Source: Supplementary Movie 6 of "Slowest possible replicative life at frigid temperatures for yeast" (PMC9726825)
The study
The authors keep budding yeast (Saccharomyces cerevisiae) at 0–5 °C and follow single cells for weeks, measuring growth, division, survival, reactive oxygen species and the speed of gene expression.

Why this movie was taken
It is part of the measurement of protein synthesis in the cold. The strain carries an mCherry gene that is switched on by galactose. Cells were grown in minimal medium with raffinose, held at 5 °C for 15 days, then given 2% galactose on a glass-bottom plate coated with concanavalin A. Grey is brightfield; red is mCherry fluorescence (maximum projection of a z-stack), reporting mCherry protein. Single panel with two cells. Images were taken twice per day for 7 days; the printed clock runs from Day 15.0 to Day 22.0 and appears to count from the start of the cold incubation. The first frame is probably just before or at galactose addition. Frames were drift corrected and contrast enhanced over the whole stack. Scale bar 5 µm.

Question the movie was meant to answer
Does the mCherry signal in individual cells change after galactose at 5 °C, and if so when and how, and what do the cells themselves do meanwhile?

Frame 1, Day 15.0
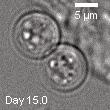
These two budding yeast cells hold a galactose-switched mCherry gene, so making red protein requires the whole expression chain to work at 5 °C. From work at normal temperatures, raffinose leaves GAL genes neither induced nor strongly glucose-repressed: Gal4 waits at the promoter, restrained by Gal80. Galactose enters partly through the Gal2 permease and binds Gal3, which relieves Gal80. RNA polymerase II then transcribes, ribosomes translate, and mCherry must fold and oxidise its chromophore before it glows. That normally takes a few hours at most; the cold should slow each step, and the movie asks by how much, and whether each cell manages it at all.

At Day 15.0 the reporter is off: neither cell shows detectable mCherry, as expected before or just at induction. Both cells have smooth, intact outlines and structured interiors, with refractile granules that are probably lipid droplets, perhaps with vacuolar inclusions, so neither has visibly collapsed after 15 days, although brightfield cannot prove viability. Neither carries an obvious bud. At roughly 9–10 µm across they are large for yeast, possibly because growth continued while division lagged in the cold, though ploidy could also contribute. They abut along a flattened contact and may be mother and daughter, or simply neighbours.

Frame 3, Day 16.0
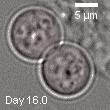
Both cells have probably begun making mCherry within about a day of galactose at 5 °C. Neither shows signal above the medium at Day 15.5; by Day 16.0 a weak, diffuse signal fills both. If this is mCherry, every step from galactose sensing to chromophore oxidation is working in the cold, though this reporter cannot tell which step sets the delay. Autofluorescence could contribute to so faint a signal, but its absence half a day earlier argues against a constant glow; a continued rise would be the stronger proof.

The two cells are similarly dim, which suggests comparable onset, and the spread through the cell interior fits a soluble protein. In other work, raffinose-grown yeast at normal temperature also induce GAL genes quickly and fairly uniformly (PMC5293160).

Neither cell buds, so division is not sharing out what they make. Both are probably growing: the distance between the centres of the touching cells widens from about 9.3 to 10.3 µm, a measure that focus affects little, although a loosening contact could contribute. The outlines themselves also change with focus and are weaker evidence. Both remain intact.

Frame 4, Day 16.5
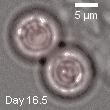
Both cells have roughly doubled their weak mCherry signal since Day 16.0. The rise is similar in the two cells and large for half a day, so continued synthesis and maturation are more likely than a constant autofluorescence, although a shift in focus makes the exact factor uncertain. The pool is still small a day and a half after galactose. Besides slow transcription or translation, a backlog of folded but not yet oxidised mCherry could keep the cells dim: even in warm yeast a measurable dark fraction of mCherry is still maturing (PMC5802385), and the cold should slow that step.

The two cells remain closely matched, so neither has clearly switched on ahead of the other. Both are intact and unbudded, so any new protein stays in the cell that made it. Their apparently smaller bodies and concentric inner rings come from the focus change, not from shrinkage or vacuole remodelling; the spacing between their centres has not fallen.

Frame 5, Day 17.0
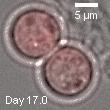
Both cells are now clearly accumulating mCherry. In this half day the signal more than doubles in one cell and nearly doubles in the other, while the medium stays almost dark. That makes autofluorescence an unlikely main source and strengthens the earlier reading that the whole chain, from galactose sensing to chromophore oxidation, works at 5 °C. The cells are about five times brighter than at Day 16.0, when the focus was similar, so refocusing does not explain the rise.

The accelerating rise after a slow start probably reflects steps in series: reporter mRNA builds up first, then protein, then a backlog of maturing chromophore. Galactose-induced Gal2 and Gal3 could add positive feedback.

The two cells, previously matched, now differ: one carries about half again as much signal through its middle. It may have switched on earlier or be synthesising faster. The fluorescence is resolved too coarsely here to say whether vacuoles or other organelles exclude the protein. Neither cell buds or loses integrity, so each keeps what it makes. The spacing between their centres reaches about 10.8 µm, consistent with slow growth, which would dilute the protein slightly.

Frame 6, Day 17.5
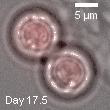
Both cells keep the mCherry they have made but show no clear gain over this half day. Central brightness is essentially unchanged in each, within a few per cent, and the stronger blur at this focus spreads the signal, so a small rise could be hidden. The pause therefore does not show that synthesis has stopped. The retained signal fits a stable, matured protein.

The brighter cell keeps its lead of roughly a third. Two and a half days after galactose, the difference could reflect earlier onset or faster expression, perhaps through different levels of galactose uptake or ribosome capacity. Neither cell buds or visibly loses integrity. Their smaller-looking bodies and inner rings are focus effects, since the distance between their centres does not shrink; it also shows no measurable growth in this short step.

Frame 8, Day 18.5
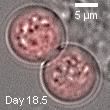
Both cells build up mCherry again three and a half days after galactose, each brightening by about a third since Day 17.5. Part of the step comes from sharper focus, but both had already brightened by Day 18.0, when focus was more similar. The brighter cell leads by the same proportion as before, and its neighbour rises in parallel without catching up. The lasting gap could mean a different synthesis rate, through galactose uptake, GAL activation or ribosome supply, although a late starter climbing at the same absolute rate would look similar.

Both cells also keep growing without budding: their centres move apart from about 10.8 to 11.5 µm while they still touch. Division therefore does not share out the protein, but the enlarging cell volume dilutes it, so synthesis has to outrun growth for the signal to rise. Refocusing exaggerates the wider outlines and makes the refractile granules, probably lipid droplets, stand out. Both cells still look intact.

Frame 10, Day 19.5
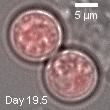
Both cells are probably still adding mCherry more than four days after galactose, so the induced expression chain has not visibly shut down at 5 °C. The signal deepens by about a tenth in each, and the brighter cell keeps its lead. The rise is now much slower than in the first two days. Neither buds, so division does not share out the pools, but the cells keep enlarging: their centres are now about 11.7 µm apart. Even a small rise in brightness of a growing cell implies continued synthesis or maturation.

The dimmer cell has a smooth, granule-poor, paler region on one flank, next to cytosol with its strongest signal, away from the contact. A vacuole excluding soluble mCherry is a possible reading, although the coarse fluorescence overlay blurs any boundary.

Refractile granules changed arrangement in both cells between Day 18.5 and 19.0, when focus was similar, so completely that their pattern cannot be matched by turning the cell in the image plane. Organelles may move within the cold cytoplasm, passively or by active transport, or the cells may roll. The smaller outlines at Day 19.5 reflect refocusing, and both cells look intact.

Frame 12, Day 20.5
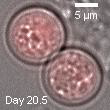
Both cells stop gaining mCherry over this day and become slightly dimmer, by roughly 15 per cent. Five and a half days after galactose, synthesis may be falling behind; growth dilutes the protein, and photobleaching or protein loss may add to the drop. Frame-to-frame variation is of similar size, so a plateau is also possible. The brighter cell keeps its lead. Neither cell buds, so dilution by division is not the cause. The cells remain enlarged, with centres about 11.9 µm apart, and growth over this one day is too small to explain the whole drop.

In the dimmer cell, a faintly paler area persists on the same flank and at Day 20.0 looks large and rounded in brightfield. This is compatible with a vacuole that stays in place for about a day, though its contrast is weak and it is indistinct by Day 20.5. In the brighter cell, refractile granules now cluster on one side while mCherry is strongest in the granule-poor cytosol on the opposite flank, consistent with crowded organelles displacing soluble protein. Focus changes prevent me from calling this active transport. Both cells still look intact.

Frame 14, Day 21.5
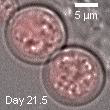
Both cells hold their mCherry without a net gain. The signal dips by about a fifth at Day 21.0 and then recovers by Day 21.5, fully in the dimmer cell but only about halfway in the brighter one. A dip that reverses so fast in both cells together is unlikely to be protein loss and probably reflects imaging. The incomplete recovery narrows the brighter cell's lead, perhaps through dilution, bleaching or turnover. The cells continue to enlarge, with centres moving from about 11.9 to 12.5 µm apart.

In the brighter cell, the granules now lie toward the contact and along its flanks, while a smooth, mCherry-rich region occupies the side away from the contact, about a quarter turn from its Day 20.5 position. Organelles may have moved through the cytoplasm, or the whole cell may have rolled. The dimmer cell's pale flank is no longer distinct.

A third granular, mCherry-containing cell now abuts the brighter one, suggesting that induction is not confined to this pair. It is at least 5 µm across and is probably an already grown neighbour that moved in: in another cell of this study at 5 °C, a new bud reached only about 2–2.5 µm in half a day. A small feature already sat there at Day 21.0, so a bud is not strictly excluded. Both original cells look intact.

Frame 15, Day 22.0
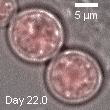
Both cells end the week still holding mCherry and now look nearly equal. Over this half day the initially dimmer cell brightens by up to a fifth while its neighbour changes little. The early lead has closed mainly because the leader has faded by more than a quarter since Day 19.5, whereas the other cell is about as bright as it was then. So this is not simply a late starter catching up. Growth dilution accounts for only part of the leader's fall; photobleaching, turnover or falling synthesis could add to it, and half-day variation is large.

Over seven days at 5 °C, the reporter went from undetectable to faint after about a day and unmistakable by two, rose more slowly to a peak at about Day 19.5, and then levelled off or declined. Transcription, translation and chromophore maturation therefore all work in the cold, but the movie cannot say which is slowest.

Both cells also grew without budding. At matched focus their diameters rose from about 10 µm at Day 15.5 to 11.6 µm now, roughly 60–70 per cent more volume if they are spherical. The third cell remains against the brighter one with its own rounded outline and mCherry, which supports a separate neighbour. Both original cells remain intact; fewer visible granules coincide with refocusing and do not show lipid use.

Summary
These two yeast cells switch on a galactose-driven gene and make functional mCherry at 5 °C. From other work, galactose relieves Gal80 inhibition of Gal4; mRNA is then transcribed and translated, and mCherry must fold and mature before it glows. The reporter is undetectable at Day 15.0 and 15.5, faint in both cells by 16.0, about twice as strong by 16.5 and unmistakable by 17.0. One cell leads by roughly a third, and mCherry deepens in both, more slowly, to a peak at about 19.5. Afterwards both level off or dim. By 22.0 they are nearly equal, mainly because the leader has faded by more than a quarter while the other has held its level. Refractile granules, and perhaps vacuoles, change arrangement meanwhile.

Neither cell buds or collapses, and both grow. The distance between the touching cells' centres widens steadily from about 9.3 to 12.5 µm, and at matched focus their diameters rise from about 10 µm at 15.5 to 11.6 µm at 22.0, roughly 60–70 per cent more volume. The authors' legend likewise describes both cells as enlarging without duplicating. Growth therefore dilutes the reporter even though division does not.

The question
Yes: mCherry rises in both cells after galactose at 5 °C. It is absent through Day 15.5, weak at 16.0–16.5, clear at 17.0, strongest at about 19.0–19.5, and level or lower from 20.5 to 22.0. The cells differ mainly from 17.0 to 21.5. Meanwhile they stay intact, unbudded and enlarging. The movie clearly shows that both express the gene, but answers only partly how fast. Contrast-enhanced, compressed overlays sampled twice daily cannot give exact onset or rates, separate transcription, translation and maturation, map protein inside the cell reliably, or exclude photobleaching. Two cells, plus a neighbour seen from 21.5, cannot represent a population.

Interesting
First, both cells enlarge without budding while making a new protein, suggesting that biosynthesis continues while cell-cycle entry is blocked or very slow. I am confident of the growth, because spacing and focus-matched diameters agree; a loosening contact may inflate the spacing. Another cell in this study, carrying Whi5 and histone markers, is described by the authors as staying in G1 while it grows at 5 °C, but these two cells carry no such marker. Whi5 and DNA markers together with the reporter would test G1 arrest.

Second, one cell leads by Day 17.0, but the lead closes by 22.0 mostly through its own fading. Dilution by growth explains only part of that; bleaching, turnover or falling synthesis could explain the rest. Confidence is moderate for the lead and the fading, and low for the cause. Raw fluorescence from many cells, with a constitutive second reporter, unexposed controls and single-molecule mRNA FISH, would separate these.

Third, the granule pattern becomes unrecognisable within half a day at similar focus, so the cold cytoplasm may remain fluid enough for organelle movement. In the study's marked cell growing in G1, the nucleus also changes position between half-day frames. Confidence is low to moderate, because the cells may roll. Vacuole and lipid-droplet markers, a fixed cell-surface landmark such as a bud scar, and actin inhibition would distinguish rotation, passive movement and active transport.

